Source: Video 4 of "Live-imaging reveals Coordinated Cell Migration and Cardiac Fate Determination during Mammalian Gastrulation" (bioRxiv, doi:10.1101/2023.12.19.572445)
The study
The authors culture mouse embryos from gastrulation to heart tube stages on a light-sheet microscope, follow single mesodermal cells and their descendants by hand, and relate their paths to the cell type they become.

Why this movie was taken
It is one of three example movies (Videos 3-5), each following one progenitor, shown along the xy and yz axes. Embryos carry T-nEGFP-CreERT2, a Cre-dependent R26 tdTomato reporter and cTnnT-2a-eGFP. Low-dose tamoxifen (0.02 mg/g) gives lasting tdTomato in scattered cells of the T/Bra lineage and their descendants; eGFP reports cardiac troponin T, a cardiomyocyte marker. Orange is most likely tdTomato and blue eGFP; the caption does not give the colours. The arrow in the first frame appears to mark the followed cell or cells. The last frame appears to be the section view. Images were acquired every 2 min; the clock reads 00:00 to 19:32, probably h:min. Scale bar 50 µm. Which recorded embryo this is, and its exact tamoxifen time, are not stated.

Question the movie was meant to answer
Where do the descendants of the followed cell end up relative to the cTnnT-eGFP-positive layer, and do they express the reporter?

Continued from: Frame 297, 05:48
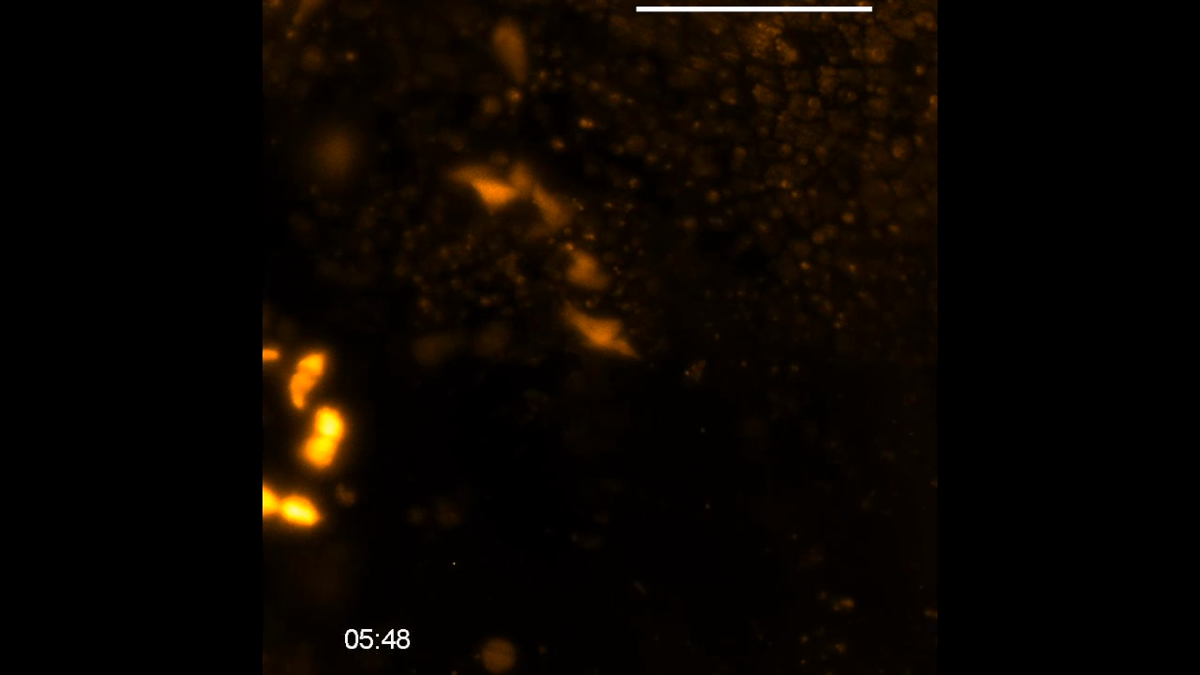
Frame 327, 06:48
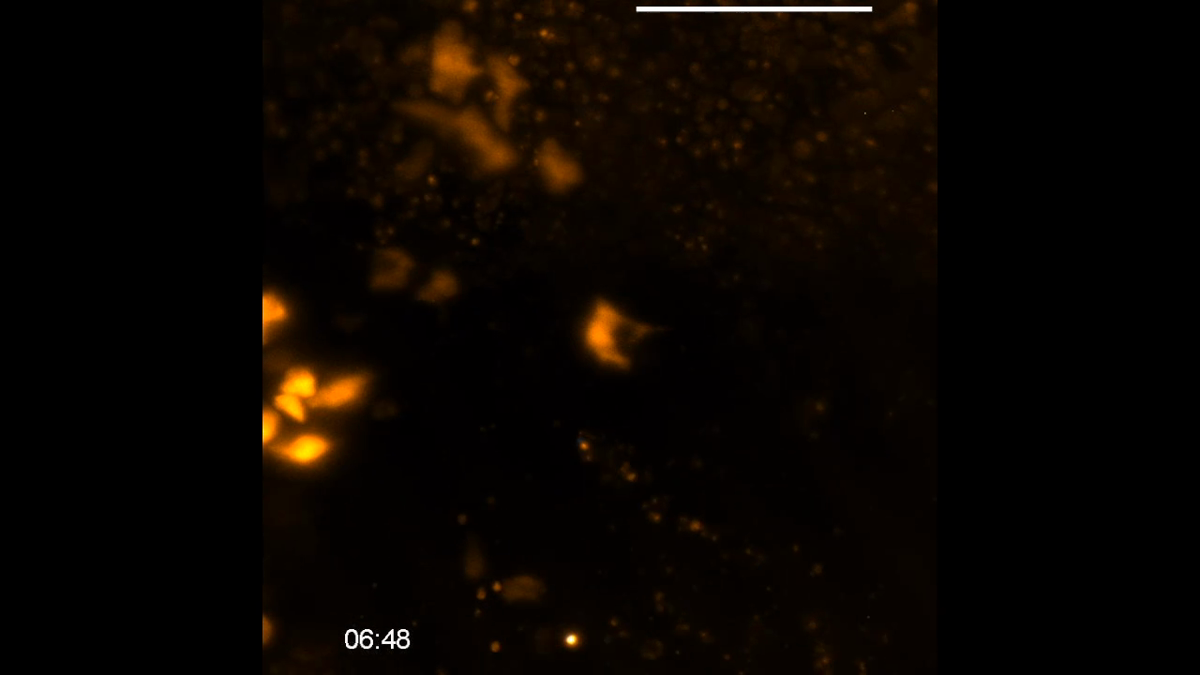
The cell followed as the outer daughter now loses its place in the arc as it and its labelled neighbours move apart. The nearest labelled cell, a possible sister but more likely partner progeny, goes from about 14 to 37 µm away, and the gap widens steadily after 06:08. The view is centred on the followed cell, and the endodermal granules pass it by about 18 µm in the hour, with faint neighbours and the bright peripheral group shifting some 13-15 µm the same way. Relative to its surroundings the cell therefore travels at roughly 0.3 µm/min; it may crawl, or ride in a layer that slides under the endoderm.

It also changes from bipolar to multipolar: its spindle forks by 06:08, broadens by 06:20, grows a thin side process by 06:36, and ends as a crescent with several tips. Competing protrusions probably explain this; it could also be bending around an unlabelled neighbour.

The two-lobed peripheral group resolves into three cells without clear rounding, suggesting that overlapping cells separated. The upper cells spread, one profile reaching about 28 µm, though it may be two cells. No cTnnT-eGFP layer is evident.

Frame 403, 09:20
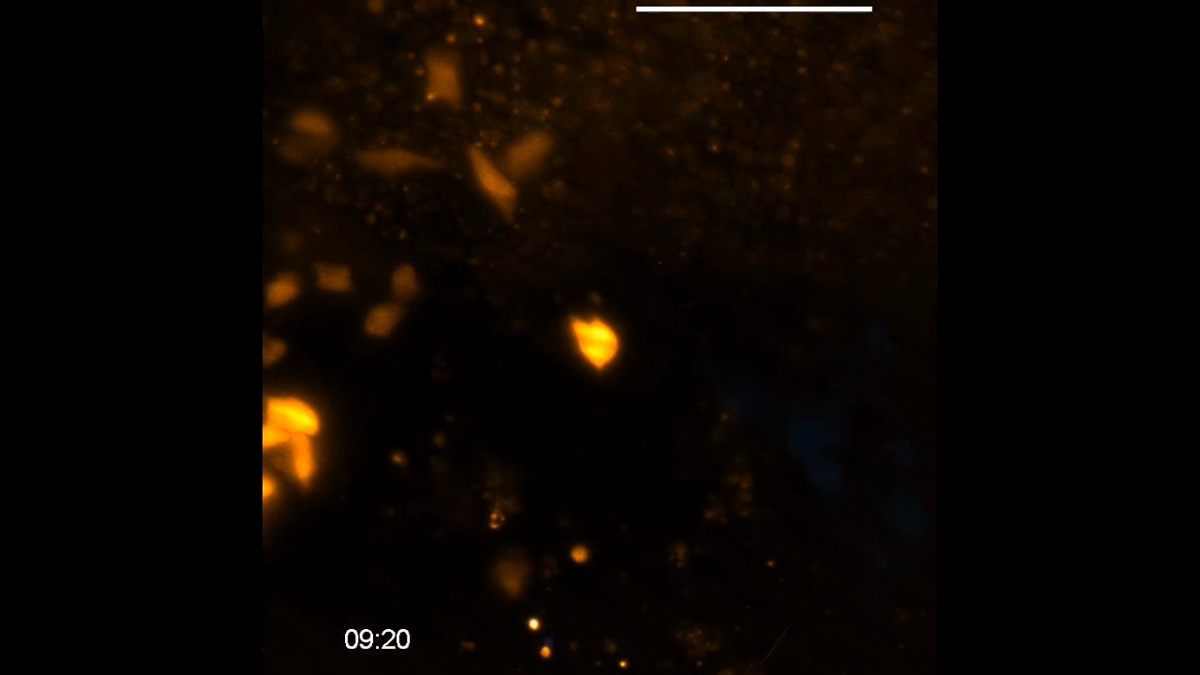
Myocardial differentiation becomes detectable as the followed cell makes its longest excursion and then compacts. Faint patches, probably cTnnT-eGFP, appear from about 08:30 and strengthen by 09:20, their nearest edge roughly 30 µm from it, opposite the bright peripheral group. Nearby cells have probably begun making sarcomere protein, although T-nEGFP is not excluded. The followed cell shows no detectable eGFP.

That cell turns bipolar, grows a branched process by 08:04 and spans about 35 µm at 08:28 with a second, opposite process. These are withdrawn by 09:20, leaving a body about 12 µm long. Meanwhile the distance to the two dimmer labelled cells grows from about 37 to 44 µm and from 48 to 63 µm, so cell and neighbours still drift apart while it probes. Brighter tdTomato may reflect compaction or focus. Compaction could precede mitosis, but a dark line across the body cannot be read as a division.

The neighbours are proliferating. The two dimmer cells each round and divide, one by about 08:36 and the other by about 09:04. The cell that was nearest the followed one in the arc joins the end of the upper chain, becomes small and round near 07:52, and is two by 08:16, probably another division. The chain then separates, supporting the earlier suspicion that the long profile contained more than one cell.

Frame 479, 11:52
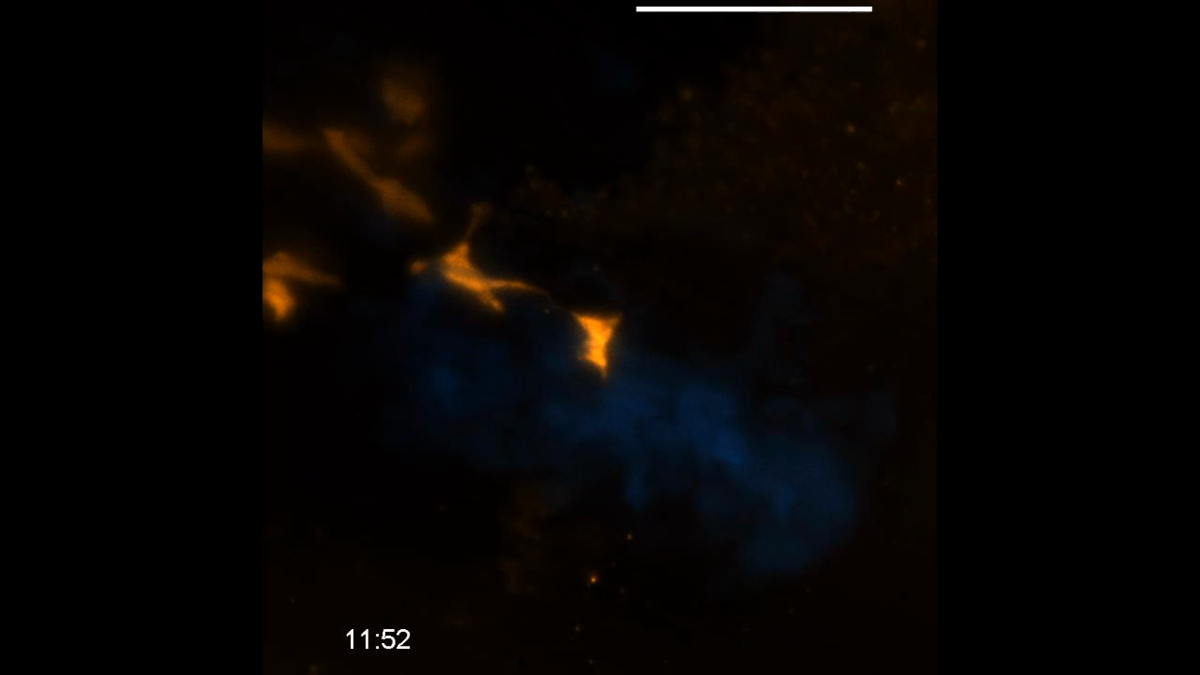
The followed cell has divided again, and its daughters spread along the edge of a growing cTnnT-eGFP layer. It is still one compact body at 09:20, constricts by 09:24 and is two cells by 09:28, so the compaction did precede division, and the dark line may have been an early sign of it. The daughters are angular within minutes and about 12 µm apart by 09:48. Since the followed daughter can be traced without a break from 03:12, this cycle lasted a little over 6 h. The pair separates to about 19 µm by 10:12 and 31 µm by 11:52, while fine processes bridge the gap for most of this time. These are probably protrusions or retraction fibres; a persistent cytokinetic bridge is less likely because the link is briefly broken and re-forms.

Scattered eGFP patches become a band about 100 µm long, coming within about 6 µm of the inner daughter by 10:16. New signal beside the outer daughter from 10:36 suggests local differentiation, though tissue movement or focus may contribute. The inner daughter's tip now meets or overlaps the band, but neither daughter shows clear eGFP. Their branched shapes would fit endocardial progenitors, but shape alone cannot settle fate. The bright peripheral group leaves view.

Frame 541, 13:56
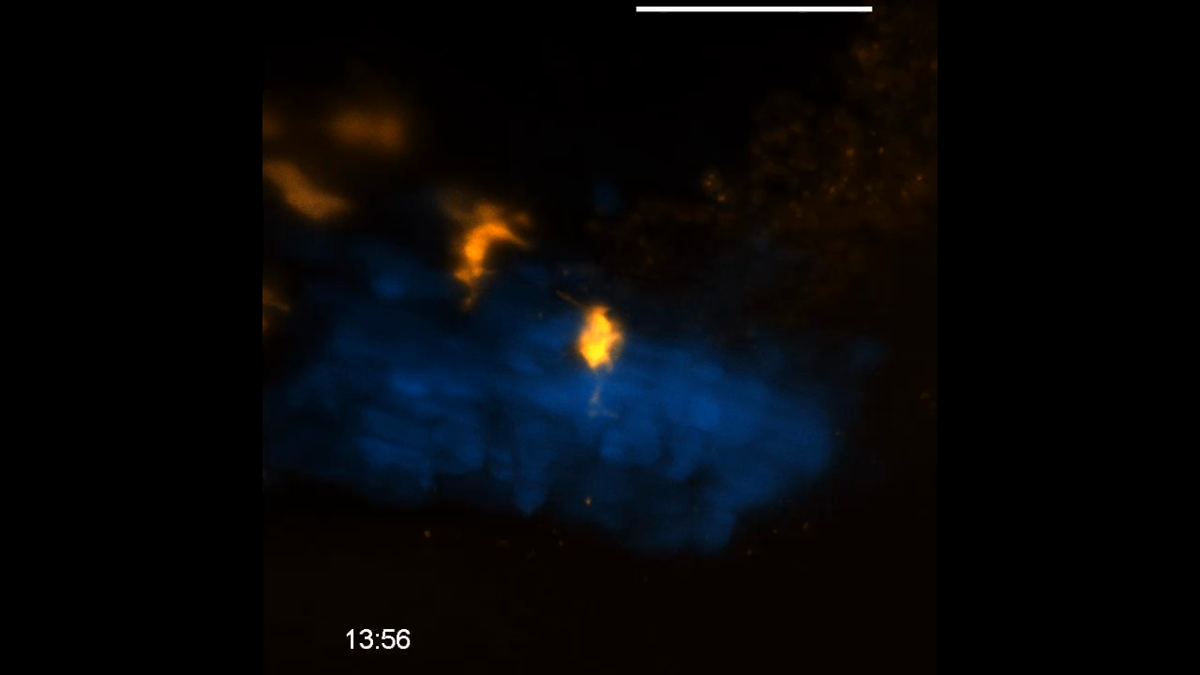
The cTnnT-eGFP layer matures into a continuous sheet while both followed daughters remain at its margin and show no clear eGFP. The band brightens and extends out of view, covering at least 120 µm. Individual troponin-positive cells, some elongated along it, become easier to make out, so more cells have probably activated the cardiac programme and accumulated reporter, though tissue movement may add some.

The daughter already meeting the band sends a thin process across it, reaching about 20 µm by 13:16, while its body stays at the margin. By 13:56 this process has become short and faint, and the body is a compact oval about 14 µm long. It may be withdrawing the process before mitosis, as before the last division, but simple retraction is equally possible. A very fine strand still joins it to its sister until about 12:44, thinning and then breaking near 12:48-12:52. The sister forms a column about 25 µm long, then shortens and branches again. They remain about 32 µm apart after the break, so the strand was not holding them together. Overlap with the sheet does not establish whether either cell lies within, above or below it.

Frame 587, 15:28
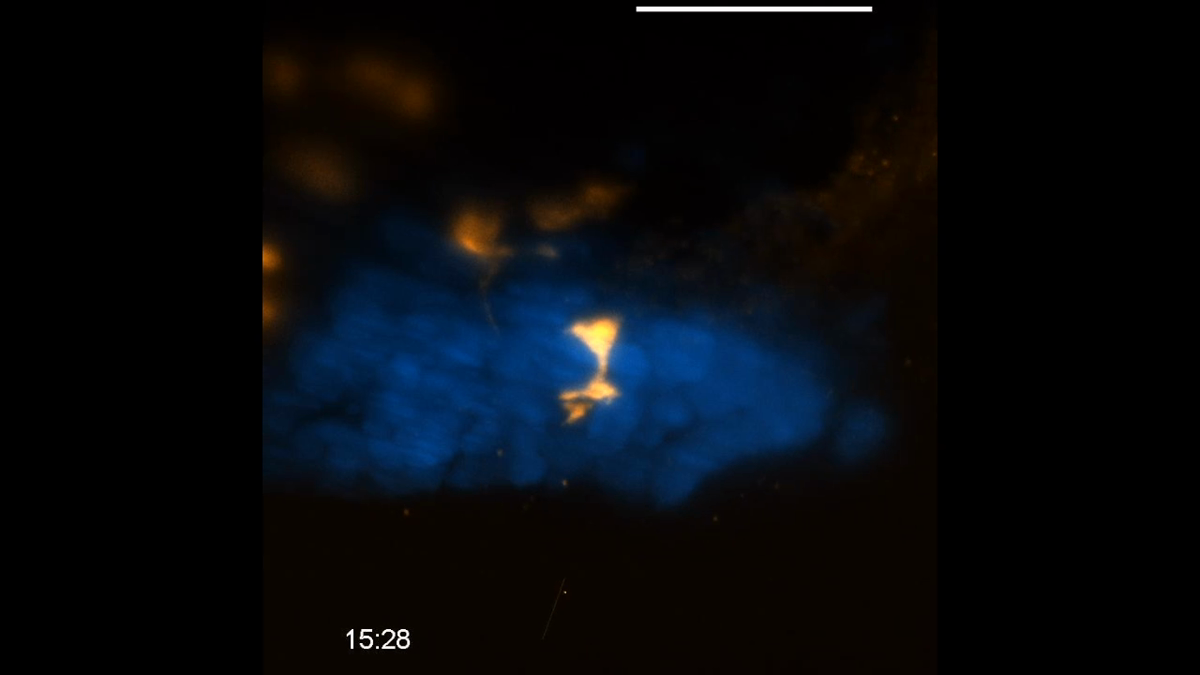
The daughter overlapping the cTnnT-eGFP layer respreads instead of dividing, so its compaction at 13:56 was probably retraction rather than preparation for mitosis. It turns angular by 14:28 and regrows a process across the troponin-positive sheet, spanning about 26 µm by 14:44. The process then becomes beaded, and by 15:28 its end has swollen into a branched lobe joined to the body by a narrow neck. Without prior rounding this is unlikely to be cytokinesis; cytoplasm probably flows into a front that has gained adhesion, though the body has not yet followed. The cell may be squeezing between cardiomyocytes or crawling over them, and overlap could hide weak eGFP.

Its sister rounds up and blurs, probably changing depth, while a thin process extends about 14 µm over the sheet. A blurred labelled profile appears beside it from 15:00; this could be a division, part of the same cell or an incoming neighbour. The cTnnT-eGFP sheet persists, with a rounded positive cell now distinct at its tapered end.

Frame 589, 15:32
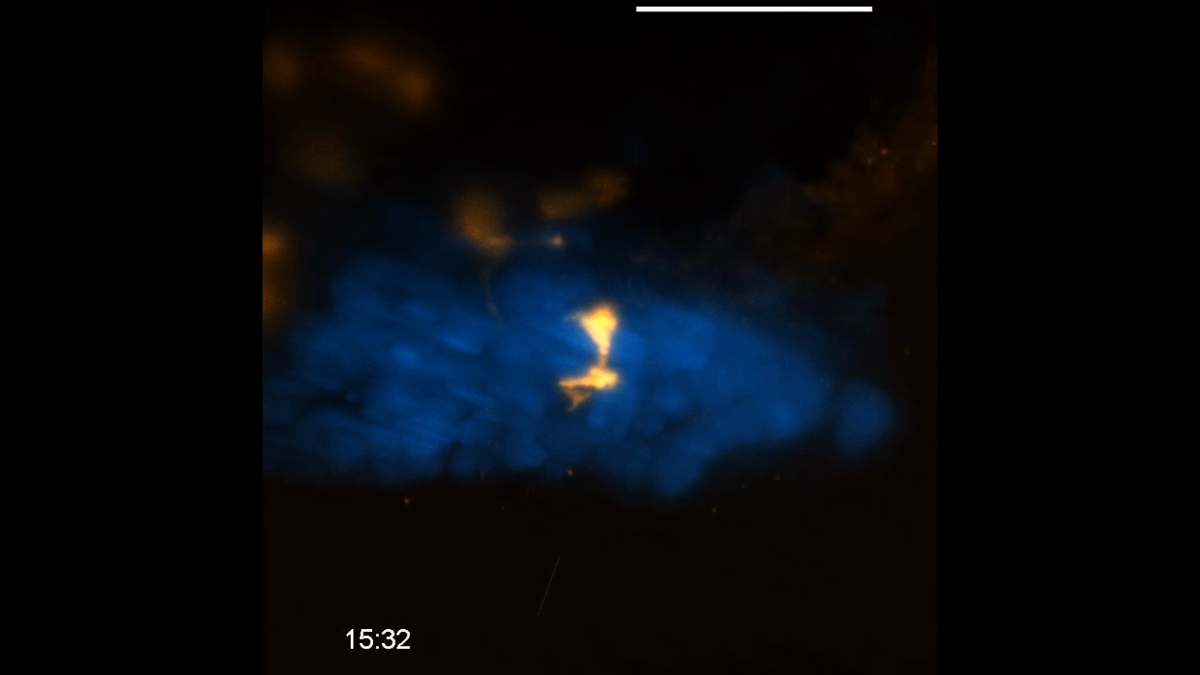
The daughter overlapping the cTnnT-eGFP sheet keeps its two-part shape, with cytoplasm perhaps starting to shift towards the front. Its body loses its broad corner and narrows to a teardrop with a fine side spike, while the lobe beyond the neck thickens and its outermost branch fades. Body and lobe remain about 12 µm apart and joined by the neck. This fits the earlier suggestion of flow into an anchored front, but over 4 min a small tilt or focus change could look similar.

The cell, the sheet and nearby granules all shift about 2-3 µm together, so this is not migration. Because the view has stayed centred on the cell body, the shift probably means that the tracked centre is starting to pass towards the lobe, though embryo movement would look alike. The sister blurs further, while its two thin processes remain, one apparently ending in a compact spot; this fits a body moving out of the followed depth. Neither cell shows clear eGFP, and bright tdTomato could hide a weak signal.

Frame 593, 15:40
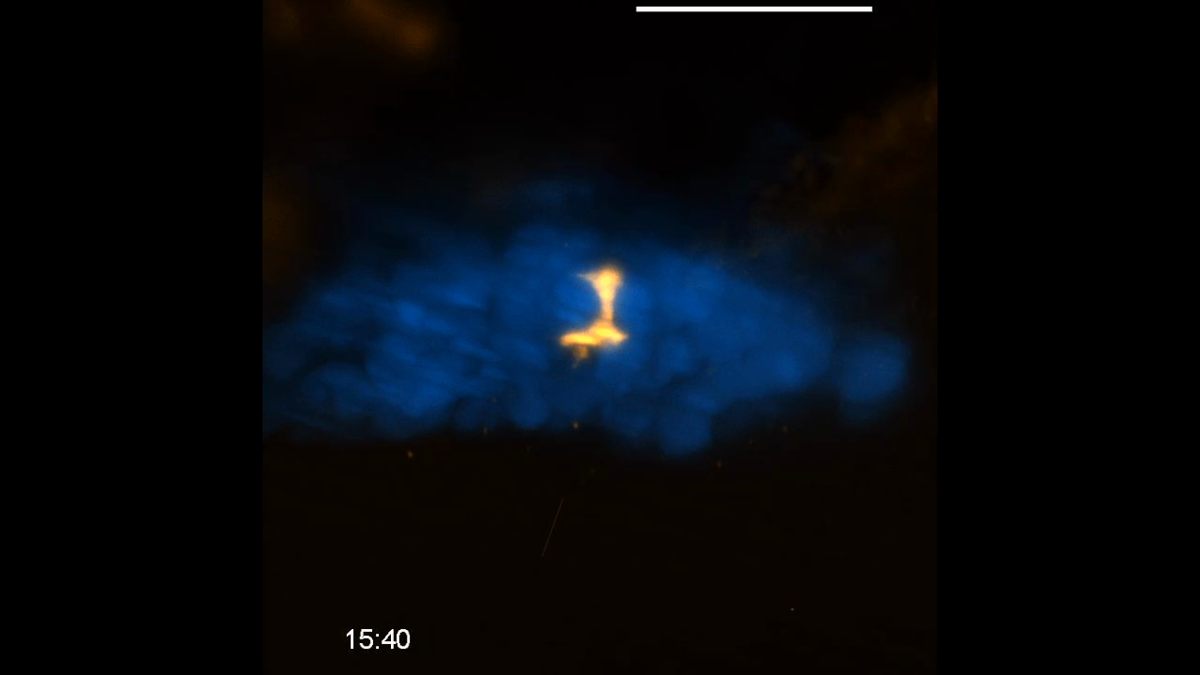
The daughter overlapping the cTnnT-eGFP sheet appears to move more of its cytoplasm into its front, supporting the earlier reading of flow into an anchored lobe. Its body narrows while the neck thickens, mostly after 15:36, and the branched lobe fills into a broad foot about 14 µm wide with one small remaining branch. Body and foot stay about 11-12 µm apart, so the rear has not yet been pulled in, and the thicker neck argues further against cytokinesis. Actomyosin contraction at the rear could drive this flow, but a change in focal depth could alter the outline too.

The cell, troponin-positive sheet and granules shift about 10 µm together in 8 min, along the line from body to foot and by nearly their spacing. The foot now occupies the centre of view, where the body had been, so the view was most likely re-centred as the tracked cell centre, perhaps the nucleus, crossed into the foot. The sister and adjacent labelled profiles fade in the same minutes and are lost by 15:40, which fits the viewed depth changing with the tracked cell rather than their dying. The remaining daughter still shows no clear eGFP of its own.

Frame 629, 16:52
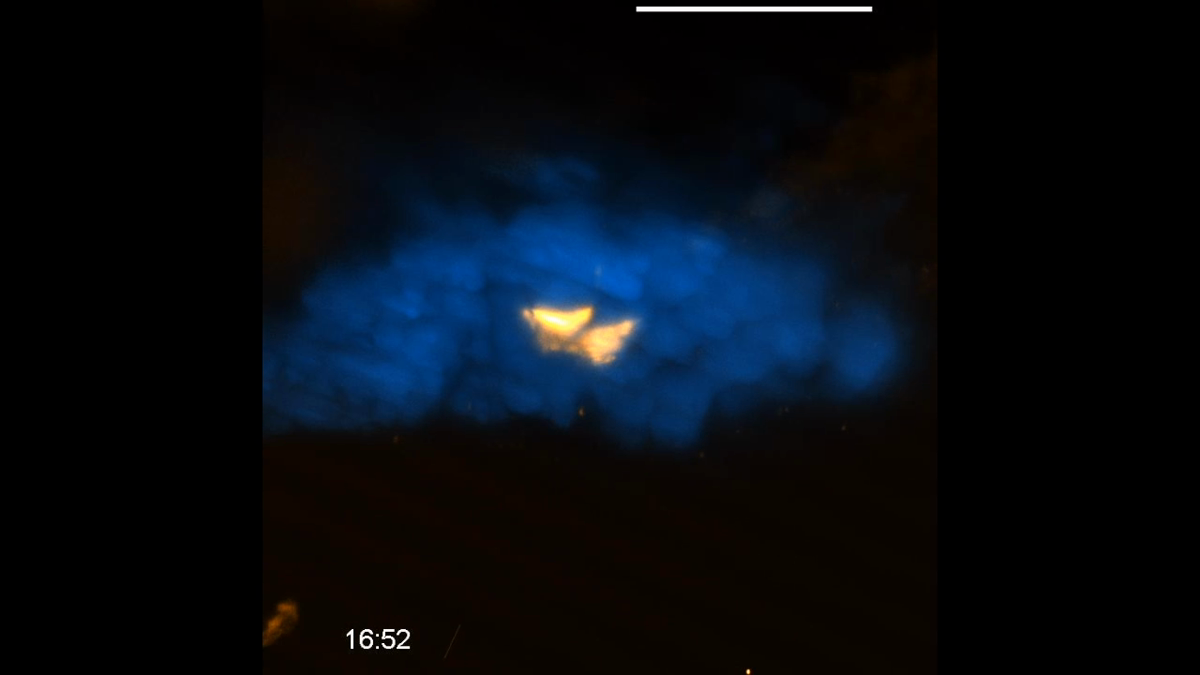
The daughter overlapping the cTnnT-eGFP sheet completes its move into the anchored foot, then appears to divide. By 15:52 the old body has emptied into the foot about 11 µm away, leaving only a thin, faint strand. This supports the earlier reading of cytoplasmic flow, and the nucleus probably crossed too. Firm front adhesion and contraction at the rear could drive such a step. Beaded traces persist behind, probably retraction fibres.

The cell compacts to about 12-14 µm by 16:04-16:20, and at 16:24 two smooth lobes are already separated by a cleft, so the split took about 4 min or less; they lie about 11 µm apart by 16:52. No other labelled cell approaches, so division is more likely than a newcomer, although complete rounding is not seen. It comes about 7 h after the last division, slightly longer than the previous cycle of a little over 6 h. Both products quickly become angular and stay touching, as in respreading.

The troponin-positive sheet persists around them. The eGFP over the two cells is no stronger than in the sheet beside them, so it could all come from overlapping cardiomyocytes, but a weak signal of their own cannot be excluded.

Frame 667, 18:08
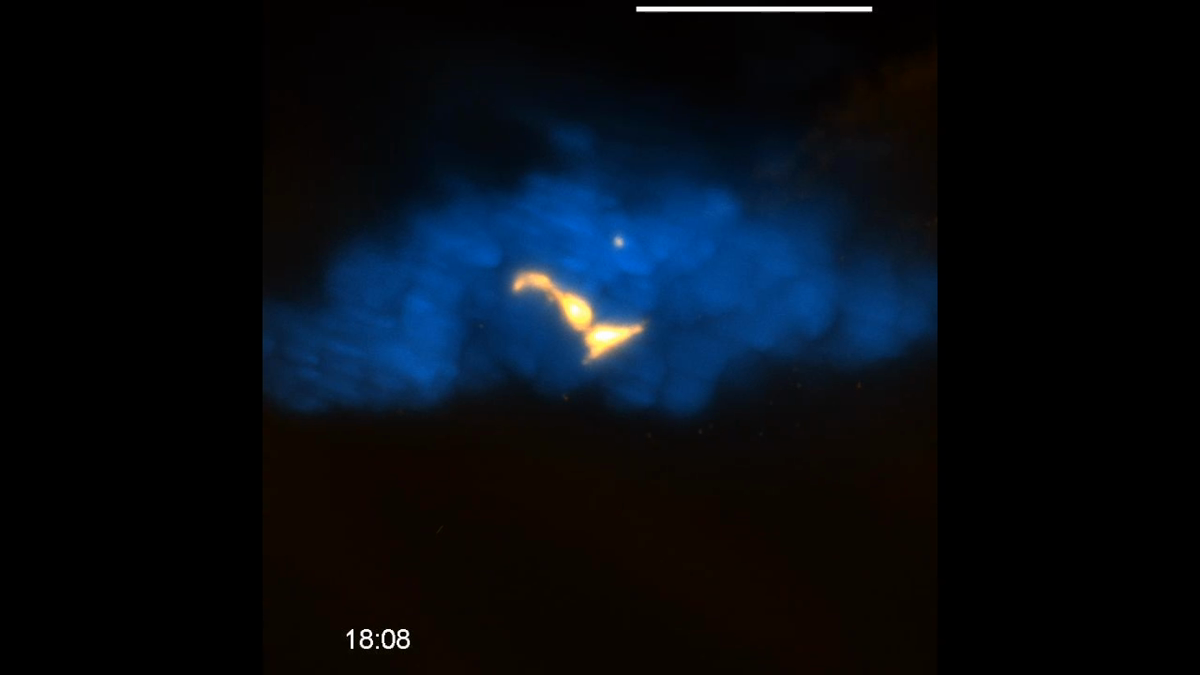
The two products of the presumed division now adopt separate shapes while staying in contact, which strengthens the reading that these are daughters. Until about 17:16 both are broad, ragged, overlapping cells. From 17:32 the upper one narrows and sends a process away from its sister; by 18:08 it has a compact oval body and a thin, hooked extension reaching about 13 µm from the body centre, with a slightly swollen end. Protrusion from the contact-free side, as earlier in this lineage, probably drives this. The lower cell gathers into a smoother two-pointed wedge, and their contact shrinks to a narrow junction, with centres still about 9-10 µm apart.

The cTnnT-eGFP sheet shifts about 4-7 µm relative to the lower daughter, on which the view is centred, so cells and sheet move past one another but which of them moves cannot be told. This suggests that they slide against the troponin-positive cells, probably in an adjacent layer, rather than being locked into the sheet, though tilt could contribute. The eGFP over the daughters matches that of the surrounding sheet, so the reporter does not separate them from it. Slender, linked cells would fit endocardium, but a section is needed to settle the layer.

